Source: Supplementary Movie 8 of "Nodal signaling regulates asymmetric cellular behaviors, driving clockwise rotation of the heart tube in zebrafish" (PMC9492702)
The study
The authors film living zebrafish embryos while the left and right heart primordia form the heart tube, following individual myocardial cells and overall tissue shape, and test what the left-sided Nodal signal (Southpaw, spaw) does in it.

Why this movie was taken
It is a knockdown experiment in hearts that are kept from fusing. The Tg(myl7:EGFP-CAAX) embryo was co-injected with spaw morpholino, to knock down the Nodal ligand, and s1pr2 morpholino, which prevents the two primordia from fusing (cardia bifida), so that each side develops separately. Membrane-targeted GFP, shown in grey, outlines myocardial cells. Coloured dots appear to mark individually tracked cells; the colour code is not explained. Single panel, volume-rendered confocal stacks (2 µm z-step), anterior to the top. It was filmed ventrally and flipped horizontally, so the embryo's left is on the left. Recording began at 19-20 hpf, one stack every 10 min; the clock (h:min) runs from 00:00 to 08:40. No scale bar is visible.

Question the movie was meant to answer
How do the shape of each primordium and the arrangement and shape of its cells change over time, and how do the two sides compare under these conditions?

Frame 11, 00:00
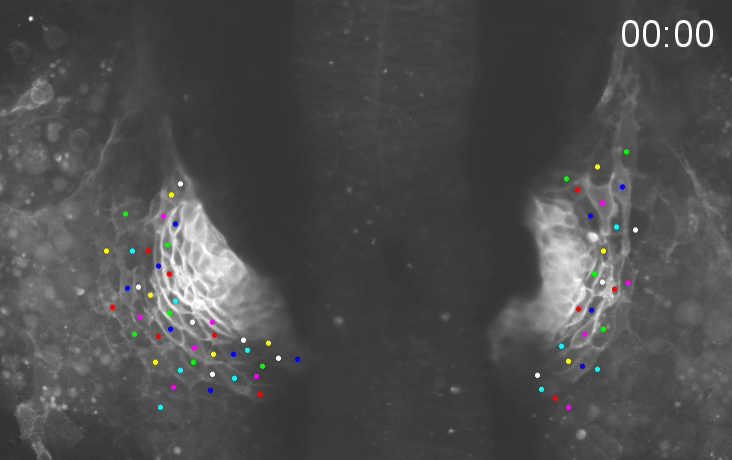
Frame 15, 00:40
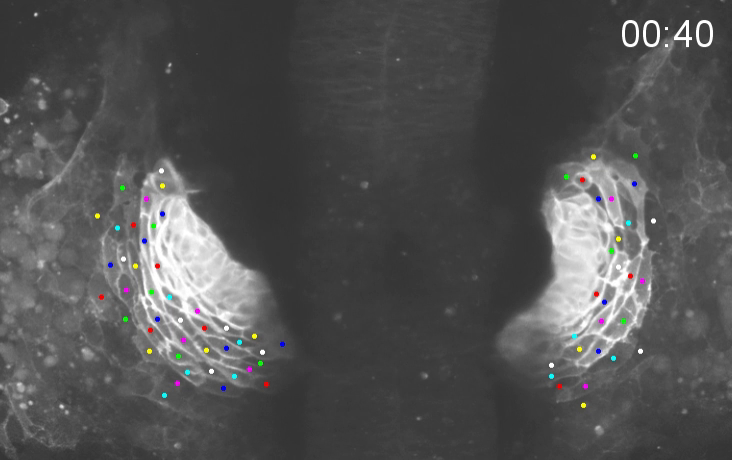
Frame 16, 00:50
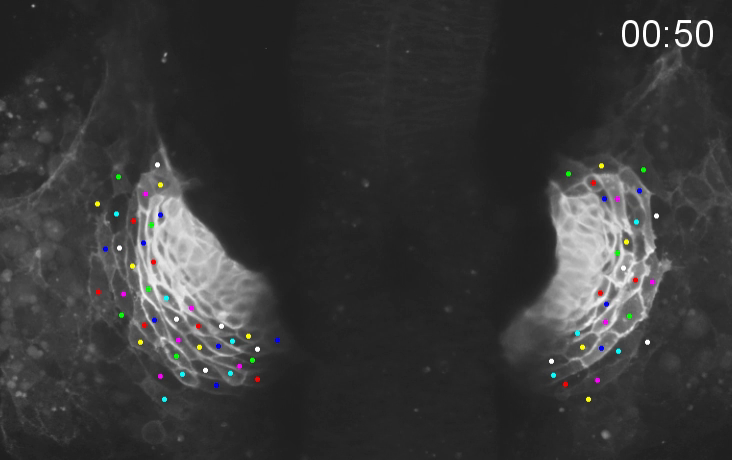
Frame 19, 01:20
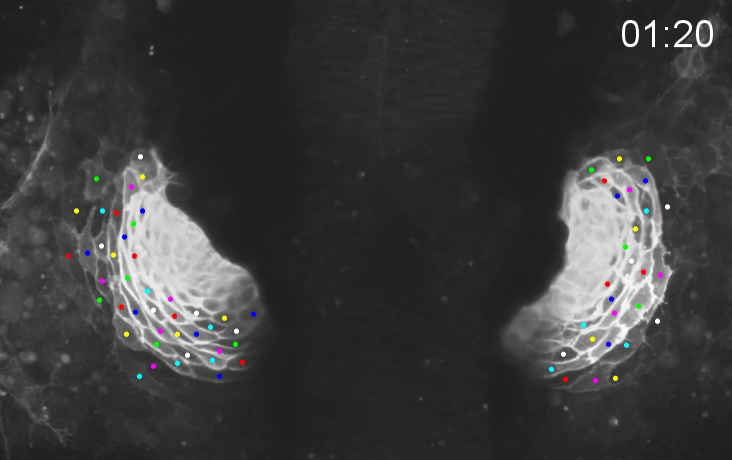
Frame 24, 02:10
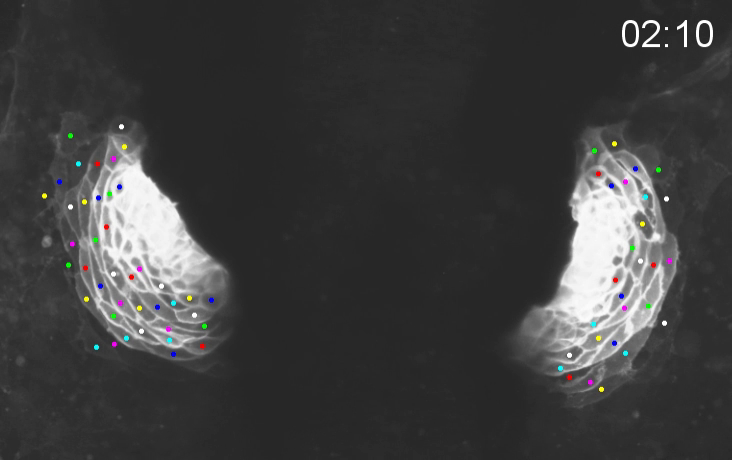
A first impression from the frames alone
Left primordium appears to translate and right to pivot, but one whole-embryo turn plus drift could explain both. In the frames, the left anterior tip and left posteromedial tracked cell move laterally and anteriorly together, so the left long axis keeps nearly the same tilt (roughly 30-35 degrees by eye). On the right, the posteromedial end stays almost in place while the anterior end swings laterally, so its tilt increases by about 20-30 degrees. The left also ends clearly anterior to the right, although it did not start so. Read literally, this is a strong asymmetry despite spaw knockdown. My inference is that a small in-plane turn of the embryo (left side anterior), a sideways drift and a symmetric outward rotation and separation of both primordia would give the same pattern. Up to about 01:20 the faint midline tissue seems to shift slightly leftward, and subtracting that makes the two lateral retreats more alike. The 'left moves three times as far' result may thus be partly a reference-frame effect, and the underlying behaviour more symmetric than it looks. Any part surviving correction would be a Spaw-independent asymmetry or an anchored right posterior end.

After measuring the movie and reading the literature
Left heart half retreats further; embryo turn insufficient
In one Nodal-depleted zebrafish embryo with two unfused hearts, cells of the left half moved more than twice as far sideways as those of the right, and movement of the visible neural axis does not explain this, although a small turn could explain much of the head-tail difference.

What could not be tested comes first. Only one double-morphant embryo is public, its z-stacks are not available, and the neural axis fades after about frame 40. Body roll, cause and repeatability are untested.

When the two heart primordia cannot fuse, each forms its own small heart and both retreat from the midline. Here the left travels sideways and headward with its outline tilt changing little (-23 to -33 degrees), while the right keeps its posteromedial end nearly still in the image and swings outward, its medial edge going from +7 to +33 degrees. The observation is confirmed, with one contrary measure: a rigid fit to the peripheral tracked cells turns the left more than the right (11 versus 3 degrees).

The first reader proposed that an embryo turn plus drift explains both. Contrast stretching reveals neural tissue between the hearts until about frame 31, so this can be checked for frames 15-31. Mirror symmetry would need about 17 pixels of leftward drift and a 5-8.5 degree turn (inferred). Fourteen mask and step choices gave -4 to +7 pixels and -4 to +5 degrees. Injected movements of that size were recovered. The sideways inequality survives in 14 of 14: 18 of 18 left cells moved further out than the median right cell, with mean ratios of 2.1-6.2. Those cells belong to one embryo.

The head-tail part is weaker. The axis itself slides 30-44 pixels headward, so the frame of reference matters. In most choices the right lags behind the axis, but in 2 of 14 a 4-5 degree turn removes or shrinks the left-right difference, and rejected direct registrations also leaned towards a turn. The reader was partly right here. The proposed early leftward midline shift was not seen; it went slightly right.

The s1pr2-only embryo also shows more lateral retreat on the left, in 5 of 5 masks, but there the left tilts and the right moves headward, the reverse arrangement. With one embryo per condition, individual pose is simpler than a Spaw-independent signal. In the main movie the medial edges start unequal (-29, +7) and end nearly mirror-image (-36, +33); that this starting pose causes the difference is inference.

The paper measures cell-array lengths, shows this movie in Fig. 8a and individual data in Supplementary Fig. 10, and finds no significant left-right difference; whole-primordium motion is not measured in what I read. Notochord-referenced correction is established. What remains new is one axis-registered displacement comparison. It does not contradict the authors, because array length is unaffected by translation or in-plane turning.

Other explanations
(A) In-plane turn plus sideways drift (the reader's reading). For the lateral part: against, 14 of 14 choices; ~5%. For the tilt and head-tail part: a 4-5 deg turn in 2 of 14 choices would remove most of the head-tail difference, and joining the centroids gives ~6 deg over f15-f63; ~25%. The reader's early leftward midline shift is not seen; edges and upper patches go right by up to ~7-8 px. A common 30-44 px head-tail shift of the axis is real.

(B) Body roll or pitch between the heart and deeper neural tissue: could supply the missing ~17 px lateral offset. Untested; ~20%.

(C) Spaw-independent left-right asymmetry: for, the lateral bias also appears in Movie 6 (5 of 5 masks, f15-f31: L 24-33, R 8-16 px; f15-f63 L 84, R 38 with one mask). Against: head-tail and tilt pattern reversed in Movie 6, one embryo per condition, and the raw Movie 6 lateral excess is smaller (74 vs 55 px by f63). ~10%.

(D) Anchored right posterior end: stable in the image, but the axis moves ~36 px past it, so not fixed to the axis; attachment to yolk or other tissue untested. ~15%.

(E) Segmentation or display artefact: display level jumps at f15/16, smaller change f20/21; manual dots show the same inequality. ~3%.

Rivals overlap, so figures need not sum to 100%.

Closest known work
Nearest: PMC9492702 (source, opened): same embryo and images; array lengths without Spaw not significantly different. Left as new: axis-registered displacement of the two primordia, in one embryo.
PMC5298878 (opened): zebrafish cardiac-fusion tracking that subtracts notochord-tip motion and leaves out a movie without drift correction; same reference-frame remedy, but pdgfra mutants and medial fusion.
PMC3554567 (passages): Nodal sets left-right cardiac cell speeds; asymmetry absent without spaw; fused cone.
PMC12539208 (passages): spaw mutants lack strong left or right displacement of cardiac progenitors; fused cone.
PMC3724881 (passages): s1pr2 bifida and its rescue by cold; no such comparison in passages read.
PMC12135939 (search abstract only, not opened): mouse heart-loop asymmetry not fully lost without Nodal.

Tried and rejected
Direct registration of every frame to f11 (correlation falls to 0.1-0.2; it suggested 3-4.6 deg at f22-f31): not trusted, but it leans towards a turn. Patch tracking: residual over 9 px after f21, rotation near 0 to -1.7 deg. Its easy control (NCC 0.93) was unlike the data, so motion was injected into the real frames. Mirror-centre estimate: unreliable at low contrast. Otsu masks: unstable at f11. Upper and lower bands disagree (f11-f31: upper -1.3 and -4.1, lower -0.3 and -1.2 deg), so rotation is known only to a few degrees. Frames f40-63: axial signal 1-2 grey levels; no landmark test.

